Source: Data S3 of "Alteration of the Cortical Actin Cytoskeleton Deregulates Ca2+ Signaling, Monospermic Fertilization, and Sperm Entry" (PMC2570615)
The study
The authors fertilize mature (postmeiotic) starfish eggs in seawater and examine calcium signals, filamentous actin and the egg surface, in untreated eggs and in eggs given drugs, among them heparin, conventionally used to block the InsP3 receptor.

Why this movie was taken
To follow sperm and egg surface in a heparin-treated egg; a separate movie shows fertilization without heparin. The egg is from Astropecten aranciacus (the paper writes A. aranciacus), injected with heparin before sperm were added. Single panel, greyscale transmitted light, CCD camera, no fluorescent marker. It is a close view of part of one egg's edge; the paper describes a vitelline layer and a jelly coat around the egg. The printed clock is min:sec, from -00:20 to 07:52, with 0:00 set at sperm attachment to the egg surface. There are 131 frames, on average about 4 s apart (calculated from the clock). No scale bar is given; starfish eggs are up to 200 µm across. The heparin dose for this egg is not stated.

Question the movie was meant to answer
What happens to the sperm and to the egg surface around it after the sperm attaches to a heparin-injected egg?

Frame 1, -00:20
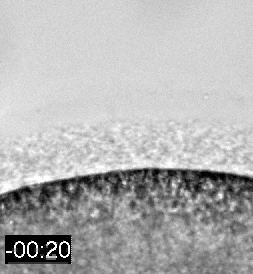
The egg is still unfertilized and at rest, 20 s before a sperm attaches. Its edge is smooth, with no raised envelope and no cone. The vitelline layer must lie close against the plasma membrane, since no gap separates them. Beneath, the cortex is densely granular; it probably includes the cortical granules, mixed with yolk and other vesicles that transmitted light cannot tell apart. The finely textured band outside the egg is most likely the jelly coat, and a faint line that follows the egg's curve farther out probably marks the outer limit of a clearer jelly zone.

In starfish generally, jelly triggers the sperm's acrosome reaction: on contact with the outer jelly, actin polymerizes into a thin acrosomal process about 20 µm long that crosses the jelly and fuses with the egg (PMC10000582). Calcium then rises and spreads as a wave, largely through InsP3 receptors. Cortical granules empty, lifting the vitelline layer into a fertilization envelope, while cortical actin builds a fertilization cone and helps draw the sperm in.

Heparin is meant to block the InsP3 receptor, so the test is which of these steps survive: attachment, envelope elevation, cone formation, sperm entry. Heparin is highly charged and may have other targets, and calcium and actin are not visible here, so the movie can report only their surface consequences. No sperm is identifiable yet; a tiny speck lying on the faint outer line could be one or just debris. Injection alone has raised no envelope along this stretch of surface.

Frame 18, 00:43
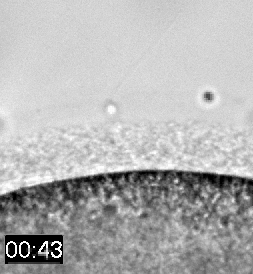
A sperm has engaged the egg, but the egg surface has not yet answered. By 00:01 a sperm head has stopped just beyond the textured band, and it holds that position through 00:43, still far from the plasma membrane. Since the clock counts this as attachment, the sperm is probably tethered by a long acrosomal process crossing the jelly; that filament is not resolved here. The faint straight line trailing outward, visible by 00:32, is most likely its flagellum. A second sperm has settled farther along by 00:32, probably in another focal plane, and whether it has reached the egg is unclear.

The vitelline layer remains flush with the membrane and no cone rises opposite either sperm. Cortical granules have therefore not emptied detectably here, though 43 s is too early to call this a heparin block. Granules shuffle in the cortex as they did before attachment.

The earlier speck stayed put as sperm arrived, so it was probably debris.

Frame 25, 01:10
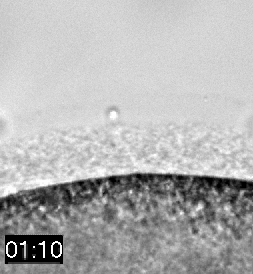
The egg surface is now moving inward together with its jelly, and the attached sperm is going farther than either, which strengthens the case for a tether. The whole visible arc of the egg edge has sunk slightly and flattened, and the jelly above it has sunk nearly as much, so the egg may simply be shifting or changing shape within its coats. Contraction of the actin-rich cortex, dragging the jelly along, is another possibility. The sperm head moves inward about twice as far as the jelly, mostly after 00:55, as if an acrosomal process anchored at the membrane were beginning to pull it; that filament remains unresolved.

The cortical granules keep shuffling at much the same pace. A dark spot appears just under the membrane at 01:02 and is gone by 01:10, so it was brief. The edge has become faintly angular, but I would not call it a cone. The vitelline layer is still flush, so no envelope has risen. The second sperm's head vanished between 00:58 and 01:02; it probably detached rather than entered.

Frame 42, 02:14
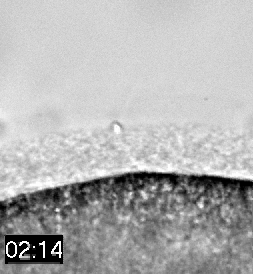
The sperm is now being drawn through the outer jelly toward the egg, and the surface is no longer simply carrying it. Its head advances through the jelly at a steady pace and reaches the outer margin of the textured band; it seems to slow after about 01:51 only because egg edge and jelly together begin to move back outward. The membrane at the angular crest now stands slightly higher relative to the jelly than at 01:10. The head's path slants toward that crest, and it looks elongated along the same slant. The acrosomal process itself is not resolved.

The crest I hesitated over at 01:10 has persisted and sharpened as its left flank sinks, so it is probably the contact site: either an early fertilization cone, built by cortical actin, or membrane tented by the tether. Heparin has therefore not stopped sperm traction so far.

The vitelline layer remains flush, so cortical granule exocytosis has still lifted no envelope 2 min after attachment. Granules keep shuffling beneath.

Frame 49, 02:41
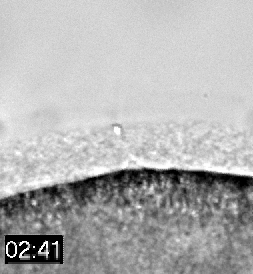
The egg is now probably answering at the contact site. Above the crest a small, pale-edged peak with a greyer interior, faint at first, becomes distinct by 02:41, and it lies on the line along which the sperm has been travelling. It is probably an early fertilization cone, or vitelline layer lifted locally around one. Its outermost tip merges with a streak of jelly that was there before the sperm arrived, so only the grey-centred part next to the crest is clearly new.

The bright rim beside the peak, away from the sperm, has thickened. That could be the first separation of the vitelline layer after granule exocytosis, but an optical halo looks similar, so I would not yet call it an envelope.

The sperm head keeps advancing through the jelly, now more slowly, and has covered about a third of its original distance to the membrane. The membrane near the crest rises, but the jelly rises with it, so the gap closes mainly because the sperm is being drawn in.

From about 02:33, the granules under the crest and the flank beside it line up in short streaks perpendicular to the surface. Similar alignment came and went in the resting cortex, so I would not read it as a response to the sperm; any actin behind it is unlabelled.

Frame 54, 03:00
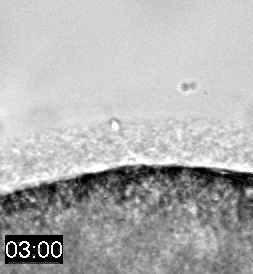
The egg surface on the flank away from the sperm is beginning to split into two layers. From 02:48 a thin pale sliver opens inside the dark cortical edge, and it persists and widens through 03:00. This is probably the first cortical granule exocytosis, opening a narrow perivitelline space under the vitelline layer, though a surface fold could look alike. Because the split lies inside the dark contour, the bright rim outside it that I considered at 02:41 was more likely a halo.

Granules beneath keep rearranging. The perpendicular streaks weaken by about 03:00, so that alignment was temporary.

The sperm stops advancing, then shifts abruptly outward between 02:56 and 03:00, more than the membrane or the jelly, both of which are drifting slowly outward. The small peak loses its sharp outline together with this, leaving a small grey spot. The tether may have slackened or been pushed back, but the sperm has not entered.

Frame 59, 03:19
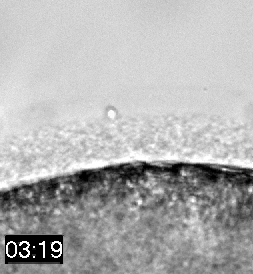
The egg's surface is splitting into layers over a longer stretch, which makes a fold less likely and favours slow cortical granule exocytosis despite heparin. The split on the flank divides into several pale lines, and from about 03:11 a thin grey layer separates the outer contour from the dark cortex near the crest, becoming clearer by 03:19. This is probably vitelline layer lifting off the membrane, still by very little. The opposite flank remains essentially single-layered, so there is no full envelope here. The crest itself rises no more than the jelly around it.

The sperm retreats in two steps, at 03:00–03:04 and 03:15–03:19; in between it even creeps slightly inward again relative to the jelly. Altogether it loses about half of the ground it had gained and returns to the outer jelly margin, its head rounder. The small peak is now hardly distinct. The lifting layer may be pushing the tether outward, or the tether may be slackening, slipping or losing its anchorage; the filament is unresolved. The sperm has not entered. Cortical granules keep rearranging beneath.

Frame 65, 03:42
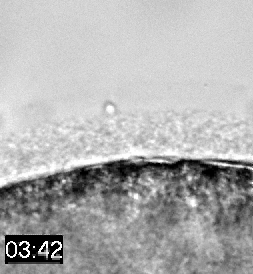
The egg's vitelline layer is now clearly lifting off the membrane in separate blisters, which strengthens the reading of slow cortical granule exocytosis despite heparin. Beside the crest, a pale lens opens between a thin outer line and the dark cortex, widening gradually from about 03:26. On the flank away from the sperm, the several pale lines resolve by 03:38 into one continuous gap. Between the two blisters the layers still touch, where the cortex rises in a small step. Secreted granule contents probably draw in water and swell each pocket, while the bridge marks where fewer granules have fired or the layer still adheres. The opposite flank shows at most a faint short sliver near the crest.

The sperm's retreat has stopped by about 03:30: its head stays at the outer jelly margin and moves outward only with the jelly around it. The lifting layer is therefore not visibly pushing it farther away from its place in the jelly. No distinct cone is visible, and the sperm remains outside.

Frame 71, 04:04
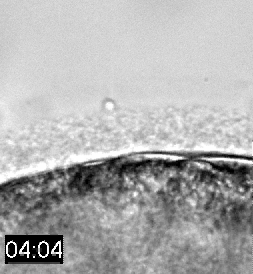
The egg's vitelline layer is peeling away over a longer stretch, now including the flank beneath the sperm, where the faint sliver I doubted at 03:42 has become a distinct short gap. The blister beside the crest lengthens and its roof smooths into an arc, as expected if secreted granule contents are swelling the space. The bridge between the two larger blisters thins to a narrow junction, so adhesion still holds there.

On the far side of that junction, a dark curved contour appears from about 03:57, sloping inward beneath the gap and leaving a grey wedge between them, with a paler granular patch below. This may be plasma membrane sinking away from its last attachment, or membrane at another depth seen in projection. Cortical granules rearrange beneath it, but single exocytotic events are not resolved.

The sperm keeps its place in the jelly and is carried outward with it, so its retreat has ended. It remains at the outer jelly margin, with no distinct cone. Envelope elevation therefore proceeds despite heparin, though patchily and without sperm entry so far.

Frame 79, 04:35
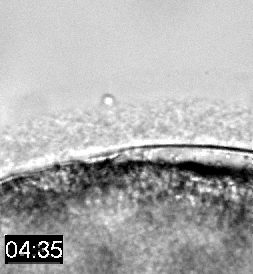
The egg's vitelline layer has broken free of the attachment between its two larger blisters, which have merged into one perivitelline space. As the pockets swell, the bridge pulls the plasma membrane into a sharpening tent until 04:23. By 04:31 it has let go, and the membrane relaxes into a low mound. The dark contour I doubted at 04:04 was therefore probably this membrane, sinking away from the bridge. Proteases from cortical granules probably helped cut the link while secreted material drew in water. Small particles in the gap from about 04:20 may be granule contents.

Under the sperm, separation reaches farther along the flank but stays narrow, and a slanting strand still links layer and cortex.

The envelope, jelly, sperm and outer debris shift outward together while the cortex near the crest stays put, so envelope elevation is now carrying the jelly and the sperm lodged in it. The sperm remains outside. The tent was probably not a fertilization cone: it lay well away from the sperm's line of approach and collapsed on release.

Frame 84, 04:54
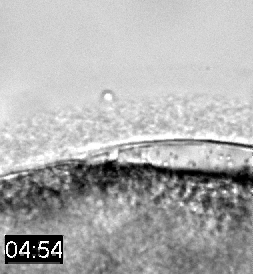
The egg's perivitelline space is now swelling quickly beside the contact region, as water probably follows the secreted granule contents beneath the lifting vitelline layer. The envelope moves outward while the membrane mound left by the broken bridge flattens, almost gone by 04:50, so the gap widens from both sides. Many more small particles lie in it and shift from frame to frame, consistent with released granule material that has not dispersed or joined the envelope. From about 04:50 the envelope shows a second fine contour on its inner side, either an added layer or its edge at another depth.

Under the sperm, the gap deepens and the slanting strand is drawn upright, probably a remaining attachment under tension. By 04:43 a second pale boundary also spans the gap on the other side of the old crest, so layer and cortex may still be linked across the whole site where the small peak stood at 02:41. Farther along the sperm-side flank, separation stays slight.

Oblique, inward-running granule streaks appear below the flattened membrane at 04:46 and partly persist, suggesting reorganization of cortical actin, though it is unlabelled.

The sperm moves outward only as far as the outer debris, so it is carried rather than expelled. It remains outside, with no cone.

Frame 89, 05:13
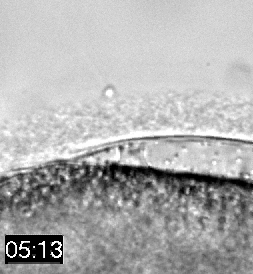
The egg keeps filling its perivitelline space from both sides: the envelope rises while the plasma membrane beneath the main pocket sinks by a similar amount. The outward shift is shared by sperm, jelly and outer debris, so part of it may be field drift, but the widening gap is real. Water following secreted cortical granule contents probably drives it. Particles in the space stay suspended and wander, so they have neither dispersed nor all joined the envelope. A dark clump on the membrane far from the sperm shrinks after 05:01, leaving a smoother surface; it may be a released attachment or material leaving focus.

Under the sperm, the narrow gap opens into a clear wedge and peels slightly farther along the flank. The upright strand holds, and a curved pale boundary next to it sharpens, perhaps a second attachment or the edge of a blister, with dark particles between them.

Cortical granules stand out more crisply near the contact region, while coarse inward-running streaks persist deeper in the opposite cortex. The sperm remains outside, without a cone.

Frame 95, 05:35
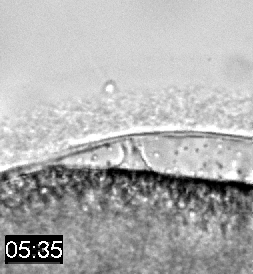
The egg's envelope and plasma membrane keep moving apart, and the pocket beneath the sperm has become a continuous, deepening part of the perivitelline space. Its peeling edge travels farther along that flank while the membrane sinks and smooths. Osmotic swelling by secreted granule contents still explains this best. Many particles remain suspended and change places.

The upright strand and curved pale boundary I treated separately at 05:13 now look like two sides of one clear column joining membrane to envelope. Both sides curve or slant inward, leaving a narrow top with darker strands and a broad base, and the column lengthens as the gap widens. It is probably an adhesion stretched between swelling pockets, or gel-like secreted material. Since it stands near the former crest, a thin fertilization cone is possible, but it contains no visible cytoplasmic granules and the sperm is not being drawn in.

The sperm moves outward only with the debris and envelope, its flagellum faintly visible, and remains outside. The deep cortical streaks fade after about 05:20, so that alignment was temporary.

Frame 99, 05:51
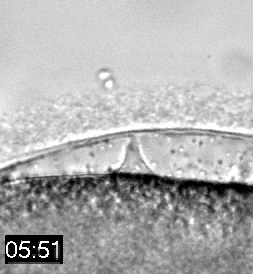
The egg's envelope is now peeling quickly off the flank beneath the sperm. By 05:43 the separation has run almost to the edge of the view, and the membrane there sinks and becomes a smooth, fine contour. Swelling by secreted granule contents probably breaks the weak remaining attachments; short dark tufts left standing on the membrane may be their remnants or secreted material.

The clear column does not break. As the pockets enlarge it narrows at the top, its darker inner strands draw together, and by 05:51 it is a smooth, concave-sided cone, broad on the cortex and tapering to the envelope. It is therefore one continuous structure, probably under tension. Its faintly grey interior makes a fertilization cone more plausible than at 05:35, but a stretched adhesion or secreted gel remains possible.

A new sperm, its flagellum briefly visible, arrives at 05:47 and comes to lie against the first by 05:51; whether it has attached is unclear. The first sperm still moves outward little more than the debris and is not drawn in.

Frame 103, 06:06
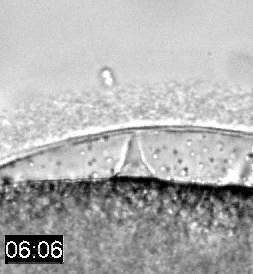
The structure linking the egg to its envelope is probably a fertilization cone. While the perivitelline space deepens by both envelope lift and membrane sinking, the column lengthens without thinning: its concave sides straighten, its neck broadens slightly, and its interior becomes more evenly grey, with pale granular spots at the base by 06:02–06:06. A purely stretched adhesion should narrow, so egg cytoplasm, perhaps pushed by actin, may be filling it, which weakens the adhesion and gel readings. Secreted material at its base could look similar.

At the far end of the main pocket, a slanting, bright-sided grey process becomes distinct by 06:02. It could be a second cone, which would suggest another sperm contact, or a remaining attachment; its tip is mostly out of view.

The newcomer sperm swings into line outside the first by 05:58, and they stay together. The first moves outward roughly with the envelope, so the cone is not drawing it in. Particles still wander in the gap.

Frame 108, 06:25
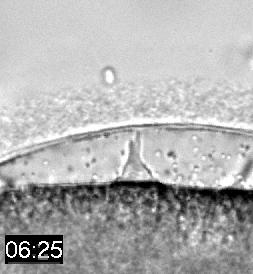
The egg's probable fertilization cone is being reshaped as the perivitelline space deepens, now mainly because the membrane sinks while the envelope rises less. The cone's broad base stays on the cortex, but its upper part draws into a narrower, nearly parallel-sided stalk with a darker grey interior. From about 06:14 its tip becomes stepped, and by 06:25 it has two points: one still reaching the inner face of the envelope, the other stopping short. Part of the attachment has probably let go, though actin-driven protrusion could also divide a tip. This slimming shows that tension still shapes the structure, so my 06:06 argument from its lack of thinning is weaker.

Throughout this interval, granules deep in the cortex beneath the main pocket are lined up in inward-running streaks, more clearly than in the resting egg. Cortical actin bundles could guide them, but remain unlabelled.

The slanting process at the far end becomes clearer and meets the membrane, but whether it is a second cone stays open. The paired sperm heads align into one elongated outline, still at the outer margin of the jelly, with no inward pull.

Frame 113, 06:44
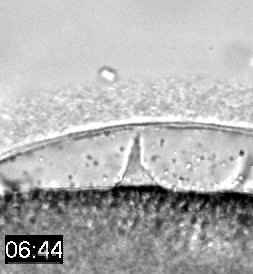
The egg's probable fertilization cone is consolidating into a single, self-supporting projection. The shorter of its two points merges into the main shaft by about 06:36, and the cone becomes a smooth, evenly grey spike with a flared base. The perivitelline space keeps deepening, mostly because the membrane sinks, but the cone hardly lengthens, so a small pale gap now separates its tip from the envelope. A fine connecting thread could still be unresolved. If the tip has let go, the lack of recoil matters: the membrane tent at 04:31 collapsed on release, whereas this holds its shape, as expected of cytoplasm stiffened by actin. That favours a cone over a stretched adhesion, though a firm gel is not excluded.

The slanting process at the far end now curves into a similarly flared base, making a second cone more plausible. The inward-running granule streaks beneath do not disappear but tilt to an oblique course, so cortical alignment persists while changing direction.

The paired sperm swing from upright to oblique without moving inward, suggesting a slack or lost tether. Neither has entered.

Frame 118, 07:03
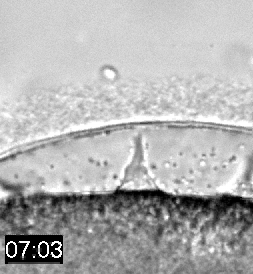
The egg's probable fertilization cone still stands without recoil, but its shape is changing. The membrane keeps sinking while the envelope hardly rises. The cone tip stays almost level, so the cone lengthens slightly and the small gap below the envelope remains. If the tip is truly free, cytoplasm stiffened by actin probably holds it up, though an unresolved thread could still restrain it. From about 06:55 its smooth taper gives way to a narrower, blunt stalk above a shouldered base, which suggests internal remodelling. The grey core now sits above a paler, granular base bounded by fine lines, so cytoplasm may not fill the whole structure evenly and a gel component remains possible.

The cortex forms a small shoulder where the far process meets it, compatible with a second cone or a pulling attachment. Beneath, oblique granule streaks at 06:48 break into a coarser pattern by 06:55.

The paired sperm outline becomes compact, probably because the heads rotate or overlap. It shows no inward pull, and no sperm has entered.

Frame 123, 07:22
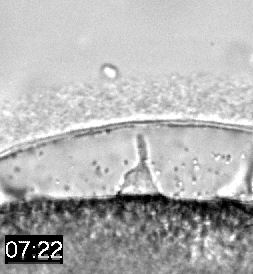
The egg's probable fertilization cone is separating into two parts: a slim, blunt stalk on a broad, rounded base. Its shoulder bulges on the side toward the sperm while the neck above tightens, mostly after 07:14. Actin in the stalk could be bundling while the base stays softer or swells, but actin is unlabelled. The base remains pale and finely lined, so secreted gel is still possible there.

The membrane keeps sinking while the envelope barely rises. The tip stays nearly level and the gap below the envelope does not widen, so the cone as a whole grows longer by about an eighth. Growth by actin would do this, but so would a tip held by an unresolved thread while the base is carried inward. A pale spot seems to pass down the stalk from 07:11 to 07:14, with a dark dot at the neck afterward. It could be a vesicle carried inward or a suspended particle crossing in front.

The far process sharpens, but its identity is still open. The paired sperm shift outward only as far as the debris, and neither has entered.

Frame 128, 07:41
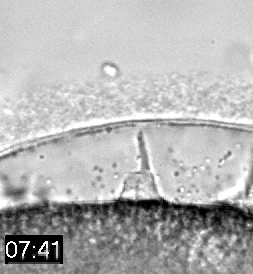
The egg's probable fertilization cone keeps lengthening, mainly through its stalk. The membrane sinks, faster on the flank under the sperm, while the tip moves slightly outward by about as much as the outer debris. The gap below the envelope does not widen. Growth by actin could extend the stalk, but so could tension through an unresolved thread, so the case for a free tip weakens a little.

Most reshaping comes around 07:30–07:33. The rounded base drops into a lower, flat-topped block, and the stalk now leans and meets its side away from the sperm. The neck tightening I noted at 07:22 was therefore temporary. The grey stalk stops sharply at the pale, finely lined base, so the two probably differ in content: bundled cytoplasm above, softer cytoplasm or secreted gel below.

Several particles in the far pocket fall into a loose row, perhaps caught on an unseen strand or gel. The paired sperm move only with the debris and remain outside.

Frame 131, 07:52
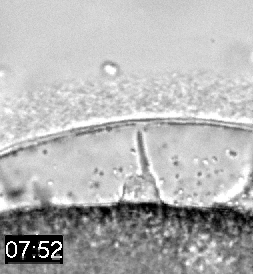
The egg ends the movie with its envelope raised and its probable fertilization cone still standing, but with no sperm taken in. The stalk slims and lengthens slightly from below: its tip stays nearly level while its lower end extends as the base drops and its flat top rounds off. By 07:52 the stalk's grey interior grades into the base along the side away from the sperm, so the sharp boundary I used at 07:41 to argue for different contents was temporary. That favours continuous cytoplasm, probably shaped by actin, though gel in the base or an unresolved thread at the tip remains possible.

The particle row in the far pocket breaks up, so it was probably chance alignment rather than capture on a strand. The paired sperm remain at the outer margin of the jelly.

In this egg, then, heparin did not abolish envelope elevation or surface protrusion, but both developed patchily and without visible sperm entry by 07:52. In the untreated egg filmed the same way, the envelope had separated by about 01:44 and the sperm head had passed it by about 06:34, so the failure here is not just a short recording. One egg of each kind cannot prove that heparin was the cause.

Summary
A starfish egg normally answers a sperm by raising intracellular calcium, emptying cortical granules to lift its vitelline layer, and building an actin-rich cone that helps draw the sperm in. This movie shows only the surface outcomes.

The heparin-injected egg starts smooth and closed (-00:20). A sperm stops in the outer jelly by 00:01 and is drawn inward through it from about 00:55, probably by an unresolved acrosomal process. A small peak forms on its line of travel by 02:41. Near 03:00 the sperm slips back as the vitelline layer begins to separate; after 03:30 it is only carried outward with the jelly. Separate blisters grow, and the main two merge by 04:31. Secreted granule contents probably draw in water, so the envelope rises, the membrane sinks and the perivitelline space deepens (04:54 to 07:52).

A column left between egg and envelope, where the peak had stood, becomes a probable fertilization cone, two-pointed at 06:25 and a slim stalk on a rounded base at 07:52. Another sperm joins the first by 05:51; both remain outside.

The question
After attaching, the sperm covers about a third of its distance to the membrane, loses about half of that gain in two steps between 02:56 and 03:19, and is not taken in by 07:52. The surface around it does respond: the vitelline layer starts separating at about 02:48–03:00, the envelope is clearly raised by 04:54, and a probable cone stands at 06:25 and 07:52.

The untreated egg's movie gives the comparison. There the envelope separates by about 01:44, at least a minute earlier and in a continuous sheet apart from the contact region, a broad granular cone stays joined to it, and the sperm head has passed the envelope by about 06:34. So this egg responded late and patchily, its cone is much thinner, and its sperm failed within a time when the untreated egg took one in.

The movie answers partly. Envelope elevation and failure of this sperm to enter are clear. The cone stands where the sperm's path was heading, which supports a link, but no filament is resolved and actin is unlabelled. With one egg of each kind, and no calcium signal, it cannot show that heparin caused the failure or acted through the InsP3 receptor.

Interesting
1. The sperm loses ground just as the vitelline layer begins to separate, in two sudden slips with a slight re-advance between them. The acrosomal tether may have slackened, slipped or broken, or fusion may have failed. The timing is clear; the cause is a guess. Labelling sperm membrane and actin, and testing for cytoplasmic continuity by dye transfer, would separate these.

2. The vitelline layer lifts as blisters joined by a bridge that tents the membrane until about 04:27. Granule release may be patchy, or adhesion locally strong. I am confident of the blistering, not the cause. Imaging exocytosis with a membrane dye alongside calcium, in eggs with and without heparin, would test this.

3. The probable cone keeps lengthening and remodelling for minutes without a sperm entering, and a second process stands at the far end of the pocket. Cone growth may be uncoupled from sperm uptake, and several sites may have responded, perhaps to several sperm. I am moderately sure of the first cone and unsure of the second. Labelled actin, DNA-stained sperm and focal stacks would show their content and any sperm beneath.

